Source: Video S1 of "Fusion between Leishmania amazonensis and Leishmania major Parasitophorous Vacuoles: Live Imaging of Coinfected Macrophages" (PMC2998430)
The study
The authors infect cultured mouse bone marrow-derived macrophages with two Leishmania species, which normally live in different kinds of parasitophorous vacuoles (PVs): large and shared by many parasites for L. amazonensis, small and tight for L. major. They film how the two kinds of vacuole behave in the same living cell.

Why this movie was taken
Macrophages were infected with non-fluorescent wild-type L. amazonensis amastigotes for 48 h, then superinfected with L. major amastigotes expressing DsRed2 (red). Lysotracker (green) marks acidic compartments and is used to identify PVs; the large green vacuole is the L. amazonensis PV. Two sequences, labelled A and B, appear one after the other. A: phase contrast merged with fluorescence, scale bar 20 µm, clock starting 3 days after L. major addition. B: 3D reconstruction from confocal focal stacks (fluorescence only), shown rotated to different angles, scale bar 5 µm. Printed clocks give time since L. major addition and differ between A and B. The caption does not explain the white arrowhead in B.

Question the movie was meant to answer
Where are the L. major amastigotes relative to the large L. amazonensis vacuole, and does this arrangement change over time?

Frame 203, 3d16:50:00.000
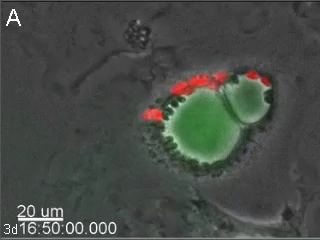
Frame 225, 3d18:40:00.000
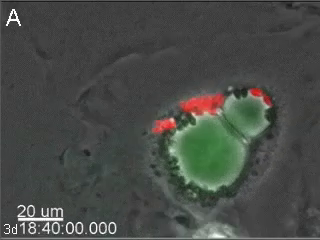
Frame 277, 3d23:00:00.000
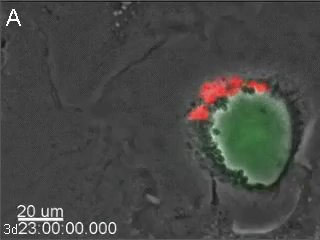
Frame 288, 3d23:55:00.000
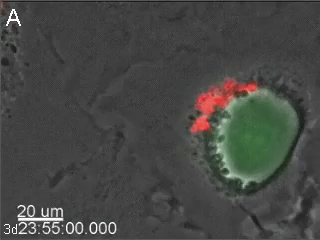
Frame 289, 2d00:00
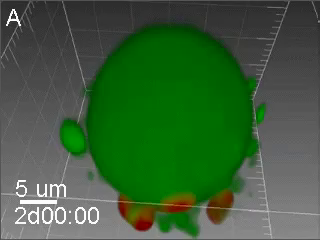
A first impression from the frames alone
Two large vacuoles fuse after more than 21 h of unfused contact, while adjacent L. major stay out. Seen: the partition is a sharp double line at 20:45 and, in the earlier notes, still sharp at 21:35. By 21:55 there is one continuous lumen, which relaxes from a pear to an oval and does not re-divide by 23:55. The DsRed2 bodies remain outside the lumen. Known: L. amazonensis vacuoles can fuse with each other. Inference: something held two docked vacuoles back for most of a day and then allowed full merger within about 10 min, and L. major vacuoles touching the same compartment did not follow. The question is what triggered the merger and whether it is species-selective. This is one event, so selectivity is not established.

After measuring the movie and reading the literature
Two big parasite vacuoles touch, then merge abruptly
In the one macrophage filmed, two giant vacuoles housing one Leishmania species stayed pressed together but visibly separate for over 21 hours, then became one within 5-10 minutes, while red parasites of a second species stayed at the rim.

First, the limits. This is one merger of one vacuole pair in one cell. It was filmed in a single plane with no membrane or content marker, so membrane fusion is inferred, and neither the trigger nor species selectivity can be tested.

What is seen is clear. The macrophage carries two large acidic vacuoles, lined by non-red amastigotes and pressed together along a straight double line from the first frame. The line is intact at 21:35, mostly gone at 21:40, and replaced by one pear-shaped lumen at 21:45. That lumen becomes oval and has not divided again by 23:55. Partition contrast goes 23.6, 11.6, 5.3, against an earlier median of 31 and a later maximum of 9.3. A search along the partition finds no gap in 256 of 260 earlier frames and gaps in 27 of 27 later ones. The four exceptions are one detector miss and three single-position dips. Visible contact therefore lasted at least 21 h 35 min, and the opening took 5-10 min.

Homotypic fusion of L. amazonensis vacuoles is the best explanation. An earlier narrow opening outside the focal plane remains possible. It is less likely because the lobes kept separate curvatures until the end. Some measurements do not help the reading. Partition contrast declined slowly over many hours, which could be focus drift or real weakening. The green ratio between the two regions shifted briefly and then returned, so it does not show mixing.

The first reader's 'something held them back' goes beyond the record, because a random fusion with a long wait would look the same. Lysotracker signal fell by more than half before the merger, so light or dye stress is an uncontrolled possible trigger. Red L. major bodies show no entry into the deep lumen, although the control for that test worked in only 5 of 8 frames. Two red bodies sit at the rim in the posture of L. amazonensis amastigotes, so separation in this cell is not proven here. It rests on the authors' focal stacks and LAMP staining in other cells.

Neither other movie has a comparable pair.

The paper shows what appears to be the same cell before the merger in Figure 1A, and the passages I read do not mention the merger. Figures 2-5 concern promastigotes. Its Introduction already cites L. amazonensis vacuole fusion and hours-long contact before zymosan phagosome fusion. PMC3279510 later shows large vacuoles fusing at 5-min resolution and rounding in minutes. What remains new is a single lower limit on contact time in a co-infected cell.

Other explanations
1) A narrow opening outside the focal plane existed earlier and widened at 21:40. Likelihood 0.08. For: no z-stack; contrast declined over hours. Against: no in-plane gap in 256 of 260 frames; lobes keep separate curvature until 21:35, whereas an open channel between unequal vacuoles should relax sooner (inference).
2) Overlap or focus artefact. Likelihood 0.02. Against: outline becomes one oval for 27 frames.
3) Some other change, such as rupture of a partition between already mixed contents. Likelihood 0.03. No evidence for it; no content marker to exclude it.
Separate questions, not alternatives to fusion:
4) Light or dye as trigger. Likelihood about 0.15. For: 10 µM Lysotracker throughout, imaging every 5 min, green falling from 76 to 31 before the merger. Against: gradual fall, abrupt merger; the fall may be bleaching, dye loss or pH. No unilluminated control.
5) Some L. major here already share a vacuole with L. amazonensis but sit at its rim. Likelihood about 0.07. For: from about frame 181 two lens-shaped red bodies indent the small lobe like L. amazonensis amastigotes. Against: focal stacks and LAMP staining in other cells show separation.

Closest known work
Nearest opened: PMC3279510 (Real and Mortara 2012). Same: L. amazonensis vacuoles in macrophages with Lysotracker, 5-min time-lapse, large-large fusion, intermediate shape rounding in minutes. Differs: fusion shown in cells infected with L. amazonensis alone; no contact time before fusion in the passages read. Left as new: a lower limit of 21 h 35 min on visible contact before fusion, in one co-infected cell.
PMC2998430 (source; opened): L. major amastigote exclusion; cites long contact before zymosan phagosome fusion. Differs: this merger is not described. It also estimates about 80 min for one promastigote-vacuole fusion, slower than the 5-10 min here.
Real 2008 Exp Parasitol and the zymosan cinemicrography paper: known only as cited, not opened.
PMC7297907 (opened by keyword): only reference-list hits.
PMC3750546 (Chlamydia inclusion fusion; search abstract only): different organism.

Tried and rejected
Content mixing from green: rejected, because Lysotracker crosses membranes, lobe thickness differs, the overlay is compressed, and the ratio returned to its earlier value. First lumen segmentation never separated the lobes even when the partition was plain, so lobe counts were discarded. The first red-overlap measure excluded red pixels by construction and was replaced, with a positive control that worked in only 5 of 8 frames. Earlier in-plane gap: sought and not found apart from 4 isolated frames. Sudden pre-merger thinning: not seen, though a slow decline over hours was. Splice: no jump at the event. Role of the red body at the partition's upper end: seen beside it until frame 260, untestable.

